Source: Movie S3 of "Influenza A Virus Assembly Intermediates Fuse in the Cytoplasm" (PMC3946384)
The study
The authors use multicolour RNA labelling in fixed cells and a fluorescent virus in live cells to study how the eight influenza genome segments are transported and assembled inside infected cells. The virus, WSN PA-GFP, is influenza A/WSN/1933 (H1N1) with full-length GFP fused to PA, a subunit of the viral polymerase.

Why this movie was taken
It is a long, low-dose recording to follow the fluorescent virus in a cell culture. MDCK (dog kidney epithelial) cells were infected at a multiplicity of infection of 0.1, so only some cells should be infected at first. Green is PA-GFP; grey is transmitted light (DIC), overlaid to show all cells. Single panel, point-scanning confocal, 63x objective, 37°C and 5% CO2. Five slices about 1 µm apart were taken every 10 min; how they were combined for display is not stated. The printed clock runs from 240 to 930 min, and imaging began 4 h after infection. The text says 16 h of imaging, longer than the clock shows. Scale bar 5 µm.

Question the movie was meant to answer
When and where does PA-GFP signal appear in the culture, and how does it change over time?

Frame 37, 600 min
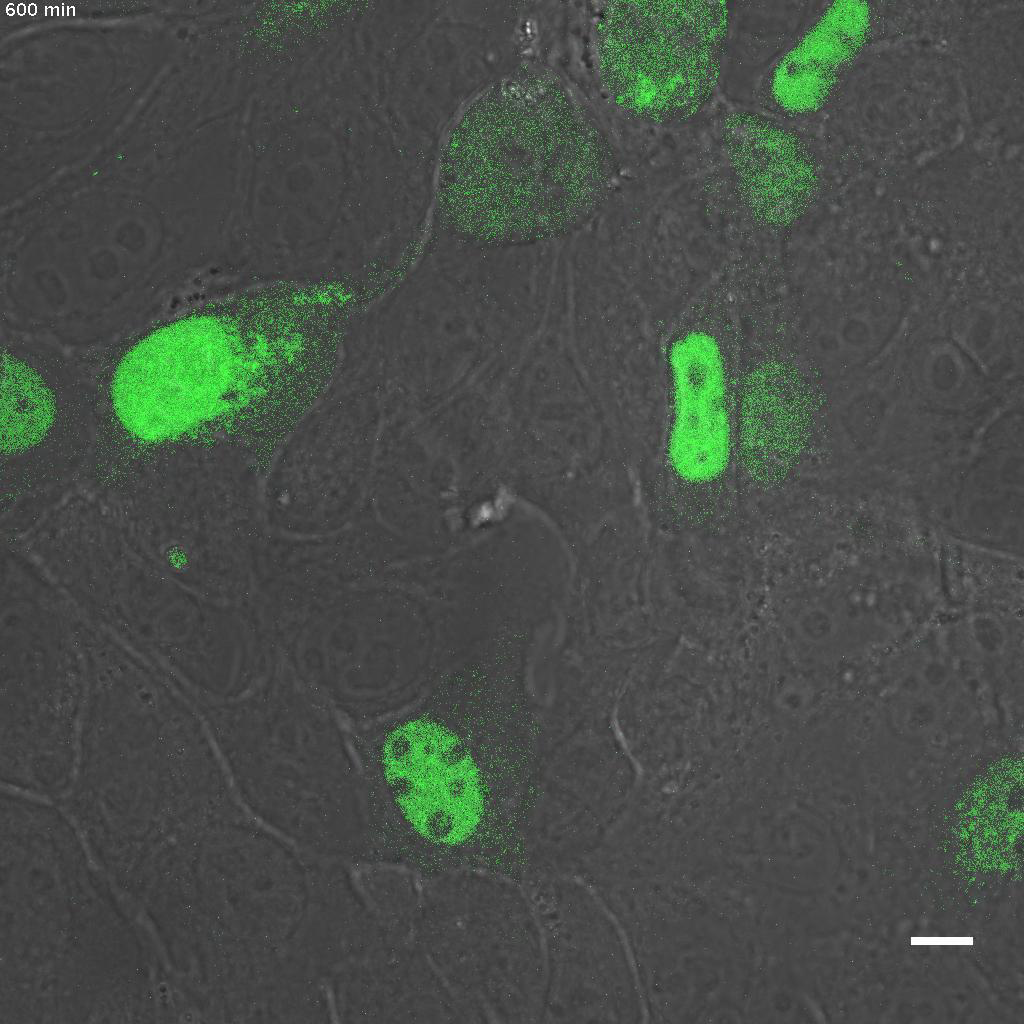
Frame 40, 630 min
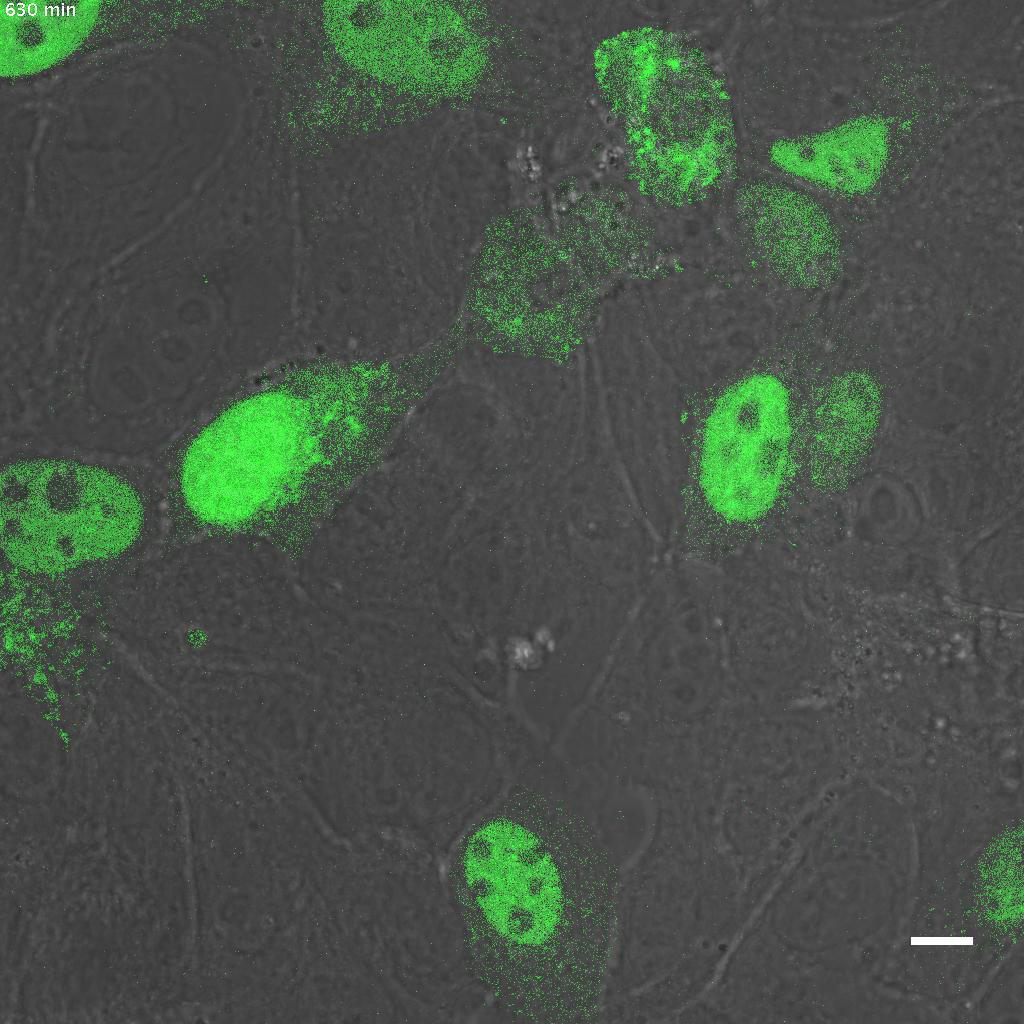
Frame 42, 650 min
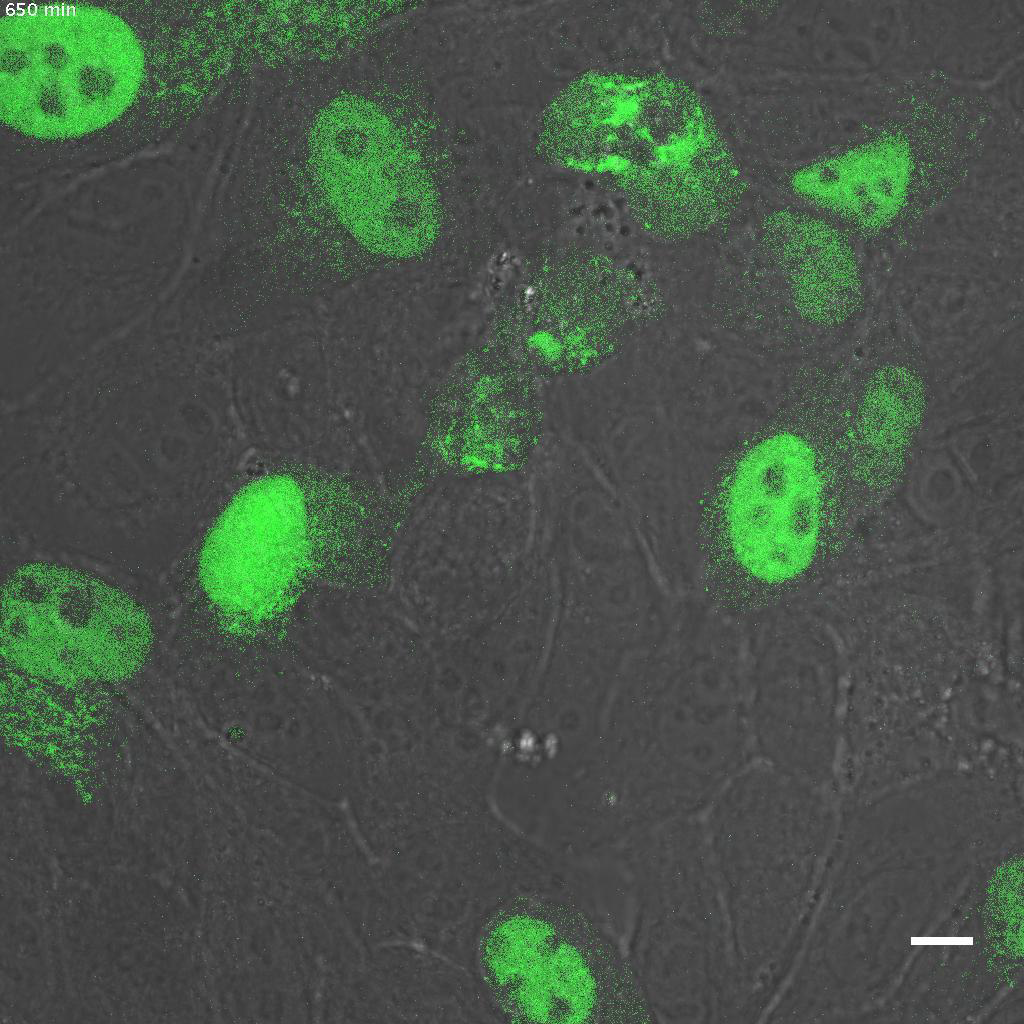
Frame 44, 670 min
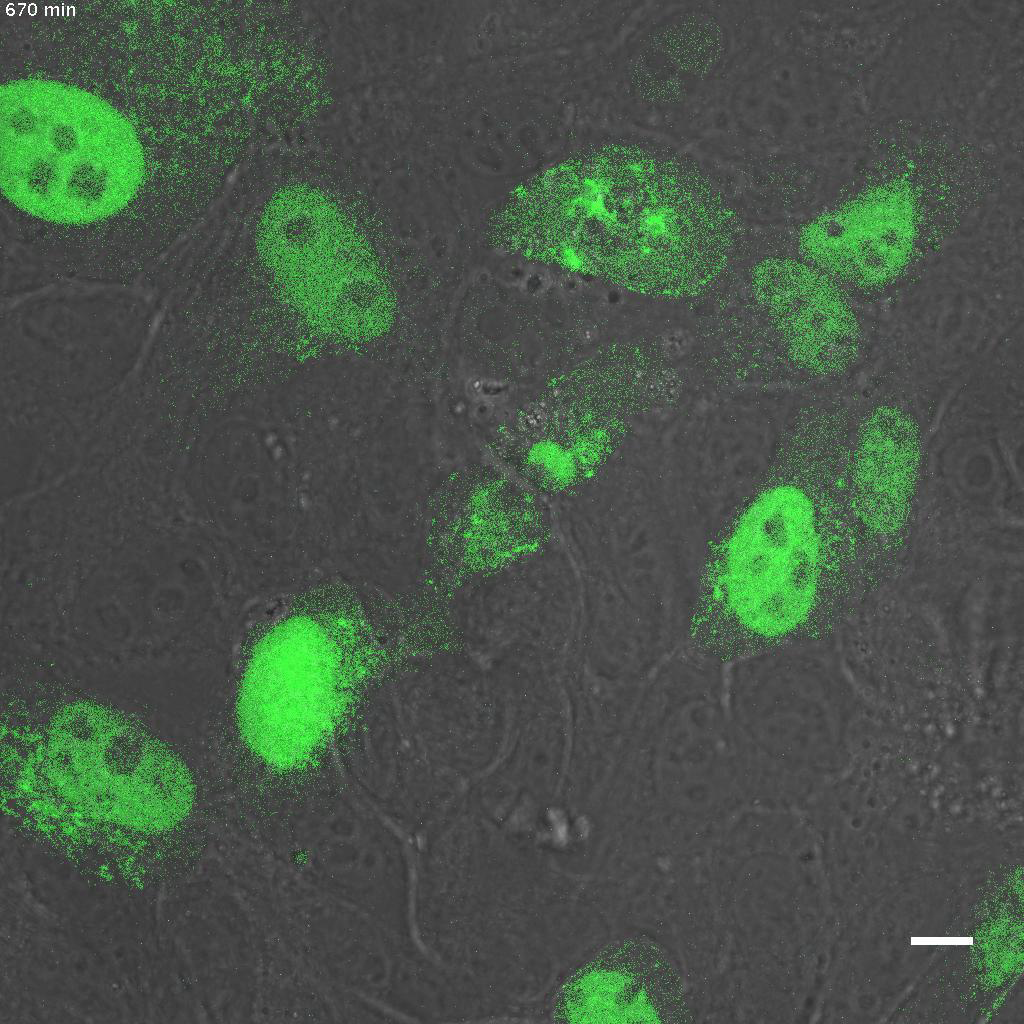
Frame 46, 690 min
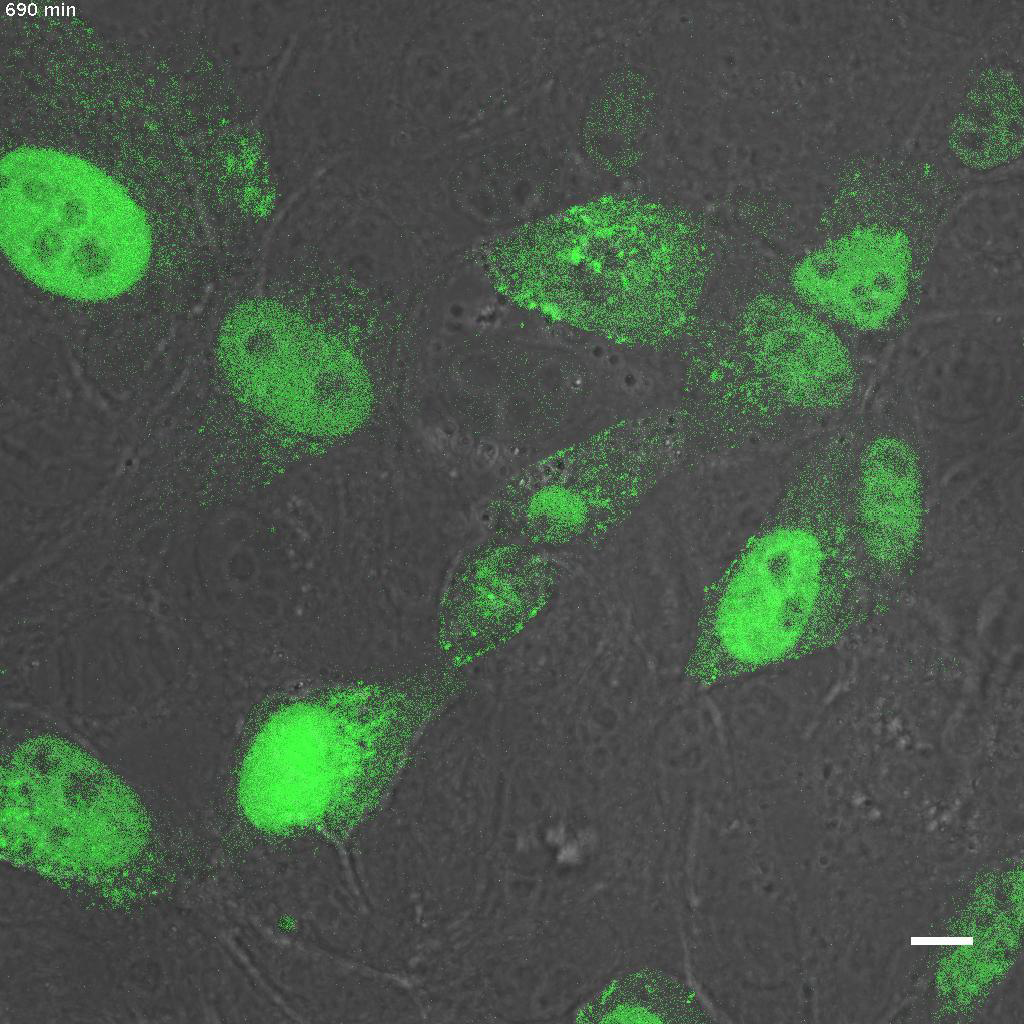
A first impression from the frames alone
The two tracked cells with nucleus-poor, whole-cell puncta are both cells that rounded up. Frames: the upper exporter and its neighbour both round at about 600-650 min and then show PA-GFP puncta throughout without a bright nucleus, while cells that did not round keep loaded nuclei beside puncta for hours. Inference: in this culture the nucleus-empty late pattern may come from a rounding or mitotic release of nuclear PA, not from export gradually draining the nucleus. With only two cells, coincidence or a shared late stage could explain it. The dim right-edge cell is also punctate and nucleus-poor, but its history was off-field.

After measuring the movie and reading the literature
One infected nucleus emptied at apparent cell division
In one influenza-infected cell out of the two that rounded up, the nucleus lost its store of fluorescent viral polymerase in one step at apparent division and did not visibly refill for nearly five hours; six of seven cells that were not seen to round kept theirs, but one lost its bright nucleus without rounding.

Influenza builds its genome complexes in the nucleus and exports them through pores. The first reader saw two nucleus-poor, puncta-filled cells that had both rounded, and proposed that division emptied them. The tests that would settle this, a DNA or envelope marker and leptomycin B on dividing cells, cannot be run on this movie. What can be counted is 1 of 2 rounded cells for the claim, and 6 of 7 scored cells not seen to round that stayed full.

The supporting cell is D. Its nucleus fills from about 450 min with almost no cytoplasmic puncta. At 590 min the nucleus breaks up; at 600-620 min D is round and diffuse with a dark centre, as a chromosome plate would leave; by 640-650 min there are two bodies. A nucleus-sized disc falls from 61 to about 25 grey levels while summed green stays at 352-368k over frames 36-39, though it had dropped from 513k one frame earlier. The centre becomes the dimmest part. Puncta and clusters are seen within 30-60 min, and D is still nucleus-poor when it leaves near 880-900 min.

The best control is V. Its signal appears when D's does, it is not seen to round, and its smooth nucleus stays about three times brighter than the rest to 930 min. Both other movies show loaded nuclei beside puncta at 16 h, as does Fig 6.

Two cells speak against a general rule. E rounds with D, but its visible part was punctate without a void-bearing nucleus at 470 min, long before. F was not seen to round, yet its nuclear disc falls from about 63 to 31-38 after 840 min and its outline blurs into E. Overlap or focus may explain F, but nuclear loss without rounding cannot be excluded. So division is a sufficient-looking route in D, not shown to be the source of nucleus-poor cells in general.

Why D does not refill is untested. Exported complexes are reported to have masked import signals, so a pool spilled late could stay out; but green doubles after division, and how z-slices were combined is unstated.

The paper uses the movie only for spread; its text search and the figures opened show no dividing infected cell. Its leptomycin result means most foci need CRM1. The nearest opened paper follows live WSN polymerase from nucleus to membrane, with no mitosis passage returned. Ten searches found no report of this. Dispersal at mitosis is textbook; failure to refill is the new part, and rests on one cell.

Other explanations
(1) Gradual CRM1 export. Against in D: loss within 10-20 min, almost no puncta before, diffuse first. For in E: puncta 130 min before rounding. D's loss 0.05; E's state 0.5.
(2) Late infection stage blocks refilling (NP import signal masking, PMC2694790; M1 binding, cited there) and mitosis only empties the nucleus once. Compatible with the main explanation; 0.45 as the reason D stays nucleus-poor. F's late loss without rounding favours a stage effect; V and N, full to the end, speak against a fixed schedule.
(3) Apoptotic or caspase leakage. Against in D: it forms two bodies, re-spreads and lasts almost 5 h, no blebbing seen. 0.05 for D; for F cannot be excluded.
(4) Focus or overlap. D's event 0.03, since V beside it stays bright and D's green is steady over 36-39; D's later look 0.15; F's loss 0.4, since it merges with E's outline.
(5) Coincidence for E 0.5 or more.
(6) Cytokinesis failure: D's bodies abut again at frames 50-52 and E's notch is gone by 43, but D's area later falls from about 30k to 15k px. Cannot tell.

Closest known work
Nearest opened: PMC4792379 (by search terms). Same: live WSN polymerase (PB2-GFP11) and NP-mCherry, nuclear early, cytoplasmic at 6.5-8 hpi, then plasma membrane. Differs: no passage on mitosis returned; gradual course in Vero cells. Left as new: a one-step spill of PA-GFP at apparent division with no visible refilling, in one cell.
PMC2694790 (opened): exported NP/vRNPs have a masked import signal and do not re-enter; possible reason for no refilling, but about pore export.
PMC3814596 (opened): review; late caspase-3 may widen pores; no mitotic route in passages returned.
PMC3164630 (opened): vRNPs on chromatin for CRM1 export; mitosis only in a reference title.
PMC3120830 (abstract opening only): vRNPs on Rab11 recycling endosomes.
PMC3874736 (abstract opening only): bluetongue virus and aberrant mitosis; different virus and effect.
Established knowledge: soluble nuclear proteins disperse at envelope breakdown and normally return.

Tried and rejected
E as a second clean case: rejected, punctate 130 min before rounding. 'No unrounded cell empties': rejected after scoring F. Cytokinesis failure: not decidable. Whole-cell p95/median as nuclear index: confounded by clusters. Disc/rest alone: overlaps between D before division, D after and E, so smoothness and images were needed. Strip measure of E before rounding: cannot prove an empty nucleus because of the frame edge. Focus slip, saturation and repeated frames as cause of D's event: rejected.

